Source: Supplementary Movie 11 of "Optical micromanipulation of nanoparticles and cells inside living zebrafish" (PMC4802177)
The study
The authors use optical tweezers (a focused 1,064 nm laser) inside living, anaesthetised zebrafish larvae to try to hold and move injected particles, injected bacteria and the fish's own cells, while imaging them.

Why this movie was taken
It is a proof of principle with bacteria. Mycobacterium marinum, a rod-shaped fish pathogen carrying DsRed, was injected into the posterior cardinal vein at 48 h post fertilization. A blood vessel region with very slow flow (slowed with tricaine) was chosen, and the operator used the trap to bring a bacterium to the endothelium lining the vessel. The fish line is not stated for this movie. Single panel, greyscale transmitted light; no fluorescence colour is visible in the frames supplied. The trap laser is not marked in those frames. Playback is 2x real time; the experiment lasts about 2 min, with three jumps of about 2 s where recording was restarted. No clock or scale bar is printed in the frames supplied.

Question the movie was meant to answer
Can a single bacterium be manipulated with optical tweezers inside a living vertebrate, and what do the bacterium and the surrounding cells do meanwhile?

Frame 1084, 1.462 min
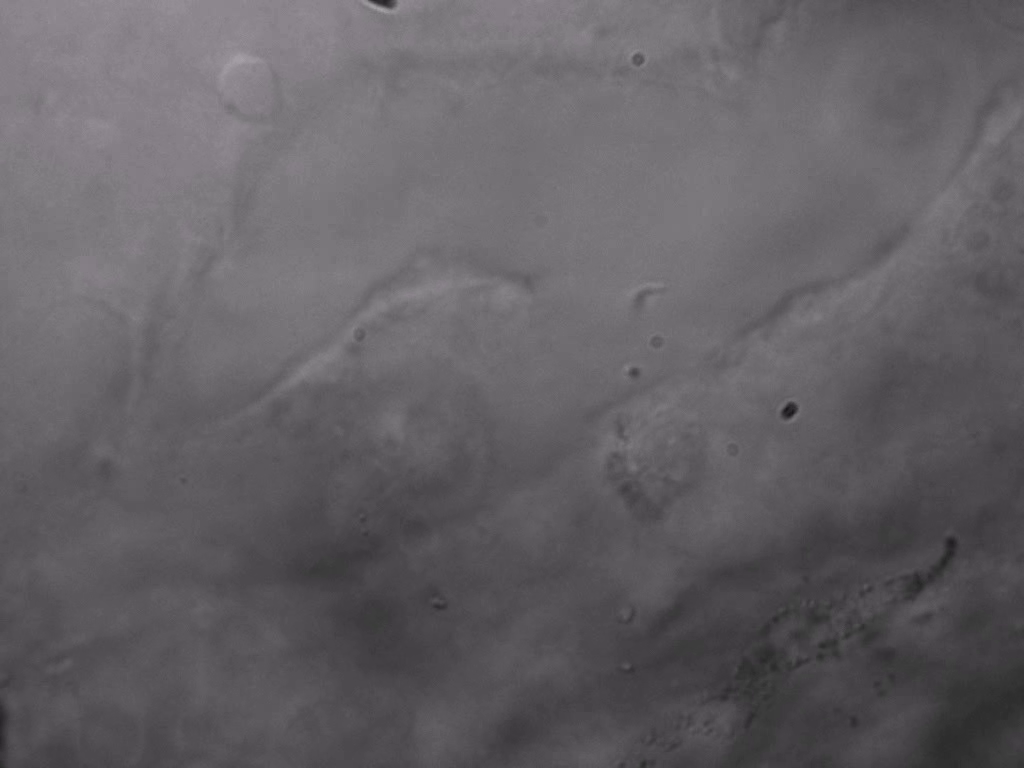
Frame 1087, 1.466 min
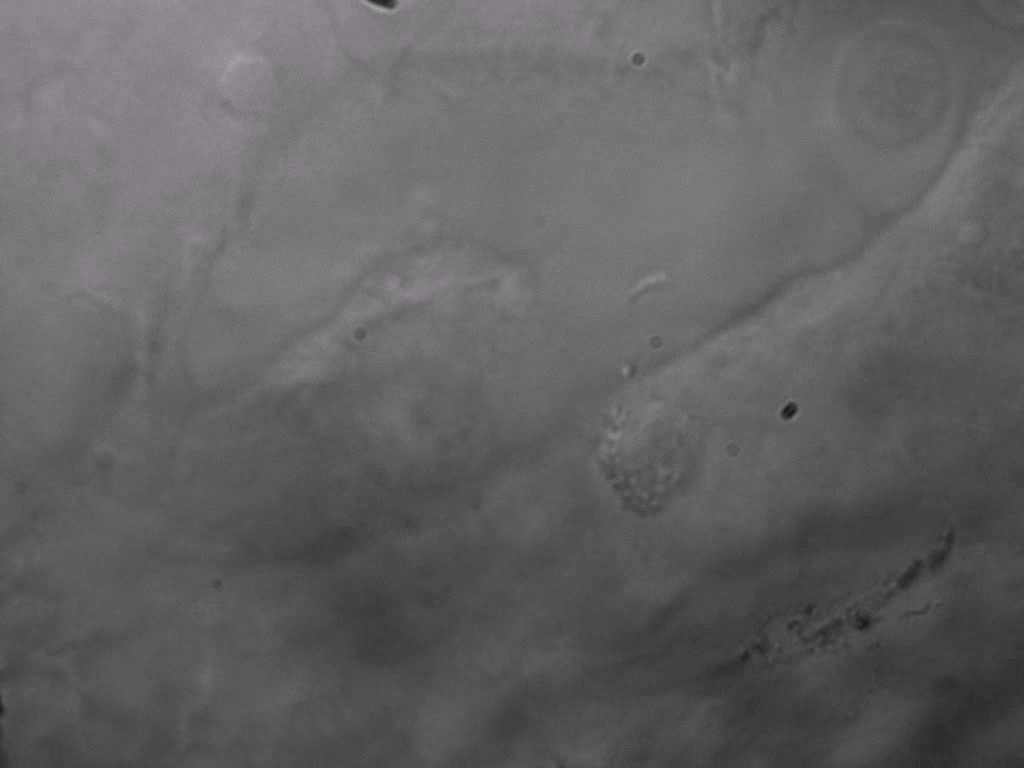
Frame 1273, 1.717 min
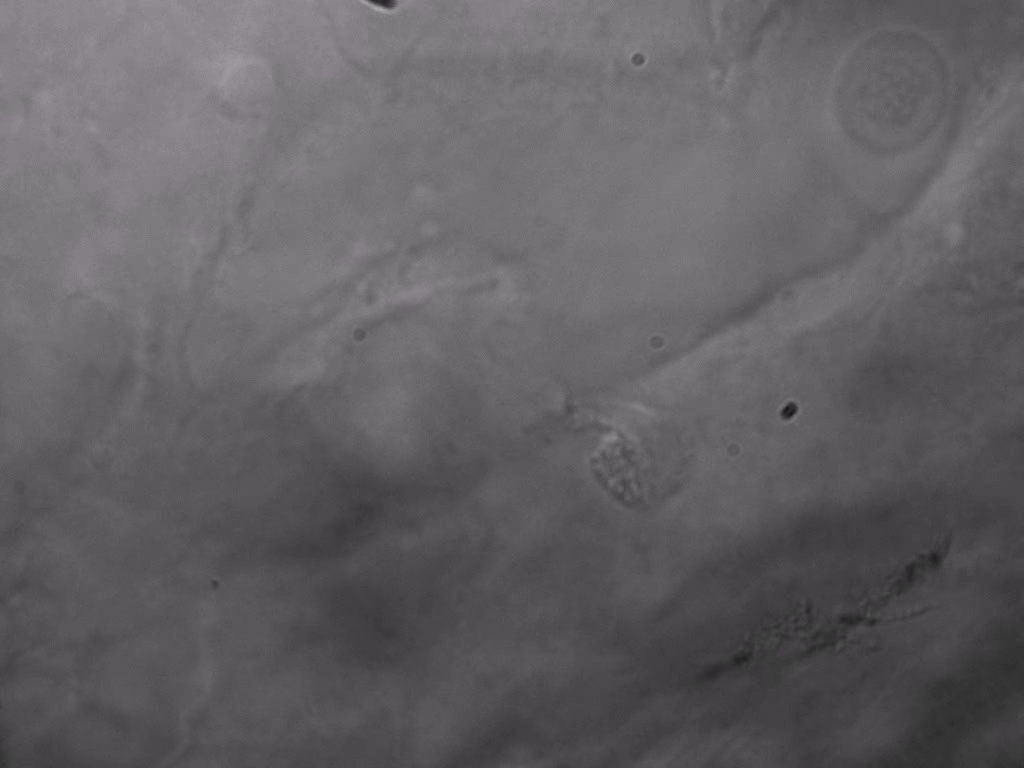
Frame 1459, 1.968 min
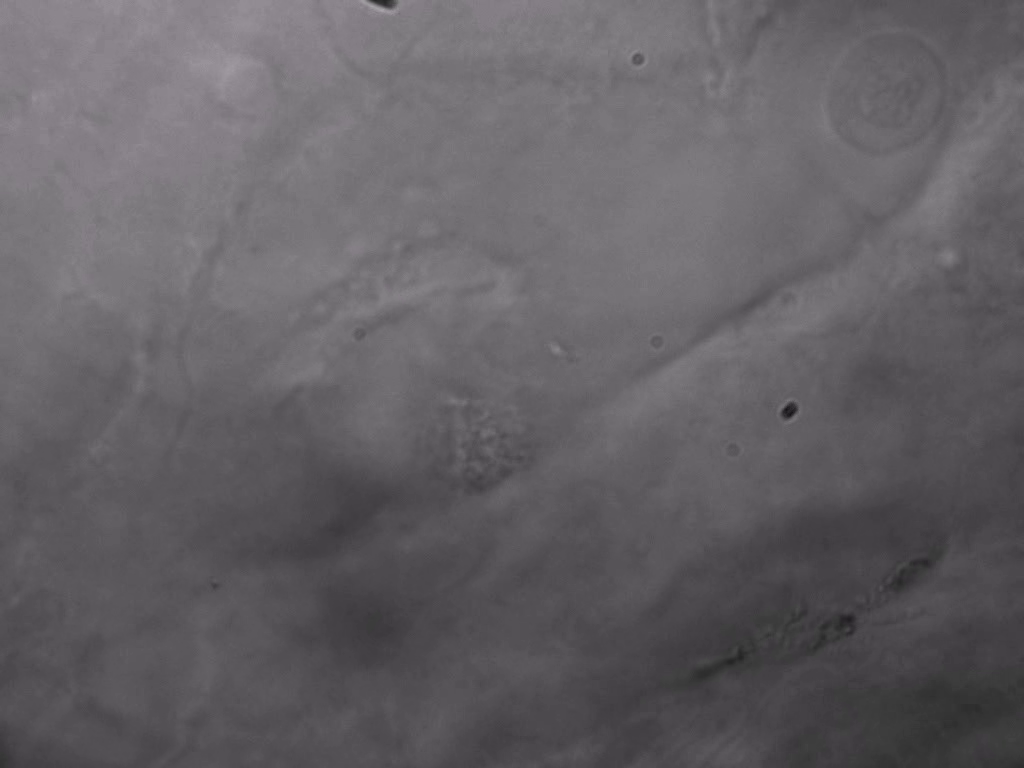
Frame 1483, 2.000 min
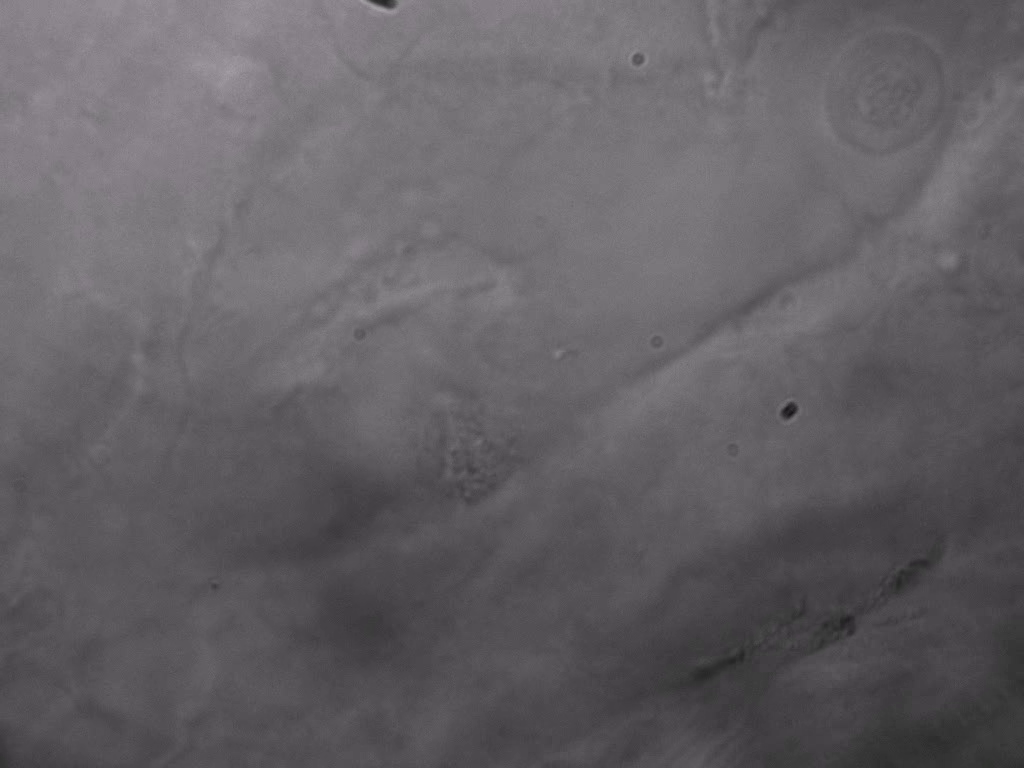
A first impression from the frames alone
A granular leukocyte-like cell pauses at the wall, then squeezes through to the apparent luminal side. Seen: from about frame 1087 to 1210 the cell body hardly moves. Folds then appear on the luminal side, granules pour into a broad lobe, two masses are joined by a waist (near 1.83 min), the rear shrinks to a tail, and by 1.97-2.00 min the granules form one compact mass beyond the wall line. Pause, lobe, waist and tail is the sequence expected of an amoeboid cell passing a tight gap. Inference: if the wall line is the endothelium, this is entry from tissue into the vessel (intravasation), caught in about 15 s beside a presented bacterium. The wall line fades at exactly this place, so the cell could instead pass through a junction between two vein channels, or crawl above or below the lumen.

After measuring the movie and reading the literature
Immune cell squeezes into vein: already reported
In one movie, one granular immune cell stops beside a vein wall where a bacterium is being held, pushes a lobe past the wall line and moves its body to the apparent blood side in roughly 18 seconds, an event the source paper already describes as the cell moving into the vein.

Three tests would settle this and cannot be run here: depth sections, an endothelial marker, and a control without a bacterium. The waist test that can be run is inconclusive. All statements concern one cell in one movie.

A large granular leukocyte crawls under the vein wall and stops near the place where a trapped bacterium is held. The first reader described its next steps correctly. For about 10 s it hardly moves (about 10 px). Folds then appear on the luminal side, a granular lobe spreads beyond the wall line, a second mass remains behind joined by a waist, the rear thins to a tail, and the granules gather on the far side. With the main wall trace the luminal share rises from 5% to 90% in about 17.5 s. Shifting the trace by -20 to +35 px keeps the direction, but the final share ranges from 74% to 100% and the half-way frame from about 1330 to 1402. Drift and splices do not explain it.

Entry into the vessel is the best reading, at about 65%. Earlier frames show a measurable wall edge past the crossing place (slope 1.0-1.7 at x 531-648 in frames 457-500, against 0.1-0.3 on displaced lines), with an erythrocyte on nearly the spot where the cell ends. Against this, that early edge lies about 40-60 px from the later trace, so focus or wall position changed, and the edge is faint during the event. Granule sharpness falls by about 20% at most, a weak argument against crawling at another depth. The cell is also lobed and C-shaped before it reaches this place, so lobes alone do not show a gap. The waist is shallow (0.57-0.78 of the lobes), nearly still while the centroid also moves little, and a second segmentation scatters it over 30 px. Cell type, passage through endothelium and the bacterium as cause are untested.

The source paper already reports the event: the cell arrests, then seems to 'decide' to move across the endothelial barrier, and 'finally moves into the vein'; Fig. 4i shows the two-part cell at the wall. Tissue-to-lumen migration is also known for zebrafish neutrophils and in mouse venules. What is left is a rough time course for one cell, without a control. Three other movies could not test it.

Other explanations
1. Crawling over or under the lumen at another depth, projected across the wall line: about 18%. For: single plane, faint edge, and displaced wall edge between the early and late parts. Against: granules stay fairly sharp and in view with the bacterium.
2. Passage through an existing opening or junction between vein channels: about 10%. For: faint edge at this spot during the event. Against: a measurable edge there in 457-500, 640-760 and 870-905. An edge in one plane does not exclude an opening at another depth.
3. Ordinary amoeboid shape change with no barrier crossed: about 5%. For: the same cell is lobed and C-shaped in 871-970 before reaching this spot, and the waist is shallow.
4. Pulled by the trap: about 2%. The bacterium stays at or above the wall while the cell moves left past it.

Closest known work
Nearest: PMC4802177 (source, opened): the same event in the same movie, reported as arrest and then movement across the endothelium into the vein. Left as new: only approximate kinetics and shape sequence for one cell.
PMC3401556 (opened at matching passages): zebrafish neutrophils with labelled vessels entering the vasculature by reverse transendothelial migration; same direction and animal, but after wounds.
PMC4504024 (opened at matching passages): mouse neutrophil below the endothelium at 2 min, re-entering the lumen from 5 min, circulating at 13 min; same direction, different species and trigger, time course of one illustrated cell.
PMC5105072 (opened at matching passages): intravenous E. coli taken up by phagocytes in the caudal hematopoietic tissue; the passages read do not describe a cell entering the lumen.
PMC7604347 (opened at matching passages): phagocytes leave the caudal hematopoietic tissue via blood or vasculature after injury.
PMC5470028 (not opened; abstract): neutrophil entry to circulation in zebrafish.

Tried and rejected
Fixed-waist test: inconclusive; the waist holds at x 583-587 in most of 1333-1375, but the centroid moves too little then to tell a fixed gap from a travelling waist, and a second segmentation scatters over 30 px.
Column-width minima in a check and many x 564 saddles in a check are mask or search-zone artefacts and are not used.
Waist control on the earlier phase: failed, mask contaminated by wall and dark spot.
Early wall tracing in a check failed because the late trace was used as its guide; a check repeated it with an early trace and displaced null lines.
A check crashed for memory. Files s8, s9 and s10 show fluorescent macrophages or labelled endothelium with particles.

